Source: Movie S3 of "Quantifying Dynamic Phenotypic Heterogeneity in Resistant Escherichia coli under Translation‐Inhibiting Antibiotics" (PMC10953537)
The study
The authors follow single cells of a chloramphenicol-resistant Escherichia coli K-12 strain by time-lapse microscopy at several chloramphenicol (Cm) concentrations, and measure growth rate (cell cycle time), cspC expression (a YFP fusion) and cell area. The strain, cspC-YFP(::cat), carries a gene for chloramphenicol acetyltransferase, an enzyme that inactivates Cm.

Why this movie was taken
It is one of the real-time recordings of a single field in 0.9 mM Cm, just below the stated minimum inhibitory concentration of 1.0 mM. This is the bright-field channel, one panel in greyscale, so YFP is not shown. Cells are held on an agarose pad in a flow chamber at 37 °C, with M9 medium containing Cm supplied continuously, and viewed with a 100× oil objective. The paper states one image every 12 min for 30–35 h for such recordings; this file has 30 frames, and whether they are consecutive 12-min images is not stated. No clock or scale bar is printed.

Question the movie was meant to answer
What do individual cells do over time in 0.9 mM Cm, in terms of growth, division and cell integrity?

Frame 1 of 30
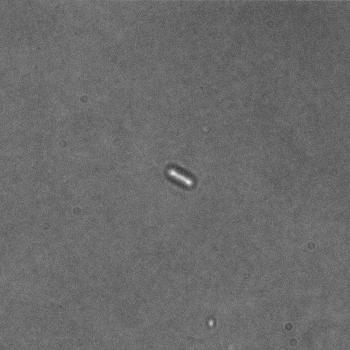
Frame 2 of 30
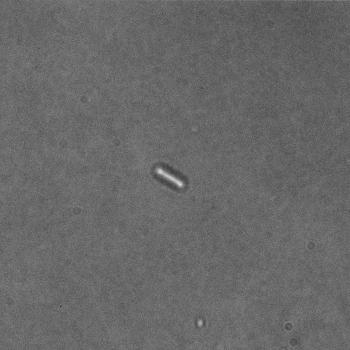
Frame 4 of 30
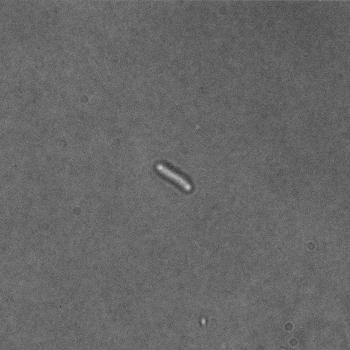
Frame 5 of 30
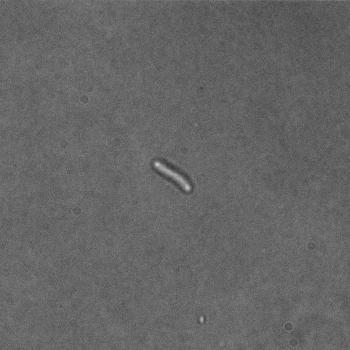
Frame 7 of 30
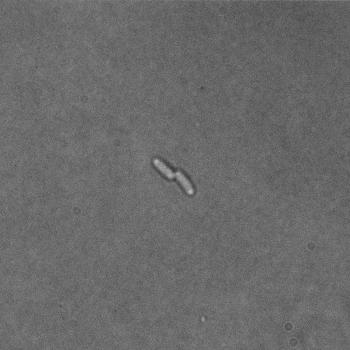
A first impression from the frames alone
Founder growth looks linear rather than exponential, so the fractional rate may be falling well before the visible stall. Seen in frames (rough by-eye lengths): the founder gains a nearly constant length per frame up to division. Its fractional gain falls from nearly a fifth per frame at first to about a tenth by frames 5-7. The daughters continue at about a tenth, then drop to about zero by frames 12-13. At its first pace the founder would have doubled in just over four frames, but it took about six. The notes read this phase as steady growth without lag. Established: a cell whose active ribosome pool grows with its mass elongates nearly exponentially. Inference: the active ribosome pool may have stayed roughly constant from frame 1, so arrest would be the end of a decline already under way and not a sudden failure after division. Linear and exponential growth are hard to separate over one doubling, and focus changes at frames 5-6 affect length.

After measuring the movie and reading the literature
Cell slows early, but so does a survivor
One drug-treated bacterium whose daughters later stopped growing lengthened fastest, in relative terms, at the very start, but the one comparison cell that went on to form a colony also dipped early, so the early dip alone does not foretell the arrest.

What could not be tested: there is one arresting founder in the set, no timed drug switch, no printed clock and no direct reading of ribosomes. The interpretation needs all of these.

The reader's observation holds. The founder in 0.9 mM chloramphenicol grew from 28.2 to 49.4 px over frames 1-6 while fractional gain fell from 0.18 to about 0.08 per frame, and its area is closer to a straight line than an exponential (chi2 3.2 against 10.7). The two daughters, measured singly, continued at about 0.08 per frame, slowed from frame 9 and stopped by frame 12, the left about two frames before the right. This corrects my earlier area-based break at frame 7.5: area misses growth once the daughters lie side by side.

The step from there to a decline under way since frame 1 is not supported. The fall is carried by the first two intervals; from frame 3 to 9 the fractional rate is about level at 0.08-0.10, and is lost afterwards. The one proliferating founder available, in Movie 1, also starts high and dips: 0.204, 0.133, 0.135. Its curvature over frames 1-4 is similar, although each dip is only about two standard errors. These two results partly meet both refuting conditions that the reader set. The early frames are also the most out of focus, outside the range where I could show that focus has no effect, and YFP images of the same cell do not show the fast first interval.

Evidence on the other side is real. Over frames 3-6 the arresting founder grew at 0.089 per frame against 0.162 in Movie 1, so the two differed well before the arrest. Summed length also gains a near-constant 4-5 px per frame to frame 10, as the reader said. With one founder of each kind, ordinary variation, cell age or drug timing explain this as well as fate does. YFP rose over frames 3-6, which sits badly with a failing cell, but the display saturates.

The source paper reports cycle times and pooled areas, with no elongation curve found, and describes this movie's cells as non-growing for about 30 h, although they divide once first. The nearest paper opened, PMC10988634, already describes early slowing followed by recovery or arrest under tetracycline. What remains is one modest example of that kind with a different drug and resistance gene.

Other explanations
1. Reader's reading, one continuous decline from frame 1 with a constant active-ribosome pool (about 25%). For: founder area is straighter than exponential; summed length gains stay near 4-5 px per frame through frame 10; no rebound, unlike Movie 1. Against: level fractional rate over frames 3-9; 1 of 1 proliferating founder also dips; displayed total YFP about doubles over frames 3-6 (27,000 to 54,000), though the display saturates and its scaling is unknown.
2. Early dip wholly optical (about 15%). For: contrast falls in the same frames in both founders, frames 1-3 lie outside the calibration, Movie 4 YFP lacks the fast first interval. Against: four edge definitions agree in sign; no focus effect on area where testable.
3. Mis-ordered frames: field jumps of Movies 3 and 4 match at zero offset (r 0.99), so the two channels are aligned; this does not prove equal time steps.

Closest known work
PMC10988634 (opened in passages) is nearest: in tetracycline-resistant E. coli a sudden dose first lowers growth rate, and slow cells then either recover or arrest. Same: translation inhibitor, shared early slowing, two fates. Differs: regulated TetA efflux, timed exposure. Left as new: only one chloramphenicol/CAT example near the MIC.
PMC9090333 (opened in passages): cat-deleted E. coli under chloramphenicol decline gradually, then halt or recover. Differs: gene deletion, many generations.
PMC11996336 (abstract only): E. coli elongation rate usually rises in the cycle. PMC8727026 (abstract only): analysis choices can make exponential growth look non-exponential.
PMC10953537 (source, opened): growing and dormant states, no within-cycle rates found.

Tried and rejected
Break at frame 7.5 from summed area: withdrawn, single-daughter lengths contradict it. First daughter split by Gaussian mixture: several frames mis-split (11, 12, 15, 17, 23, 25, 26), replaced by line-segment clustering checked by eye. Frame 6 profile lengths in a check run into the neighbouring cell and are not used. Outer-contour area: changes with focus. Focus correction: slope zero. YFP length: noisy early, and it goes against the fast first interval. Total YFP: saturated display. Movies 5 and 6: no founder. Frame interval of about 1 h is inferred from 30 frames and '~30 h', not stated. Movie 1's colony area rate falls later to about 0.04 per frame, but crowding confounds it.

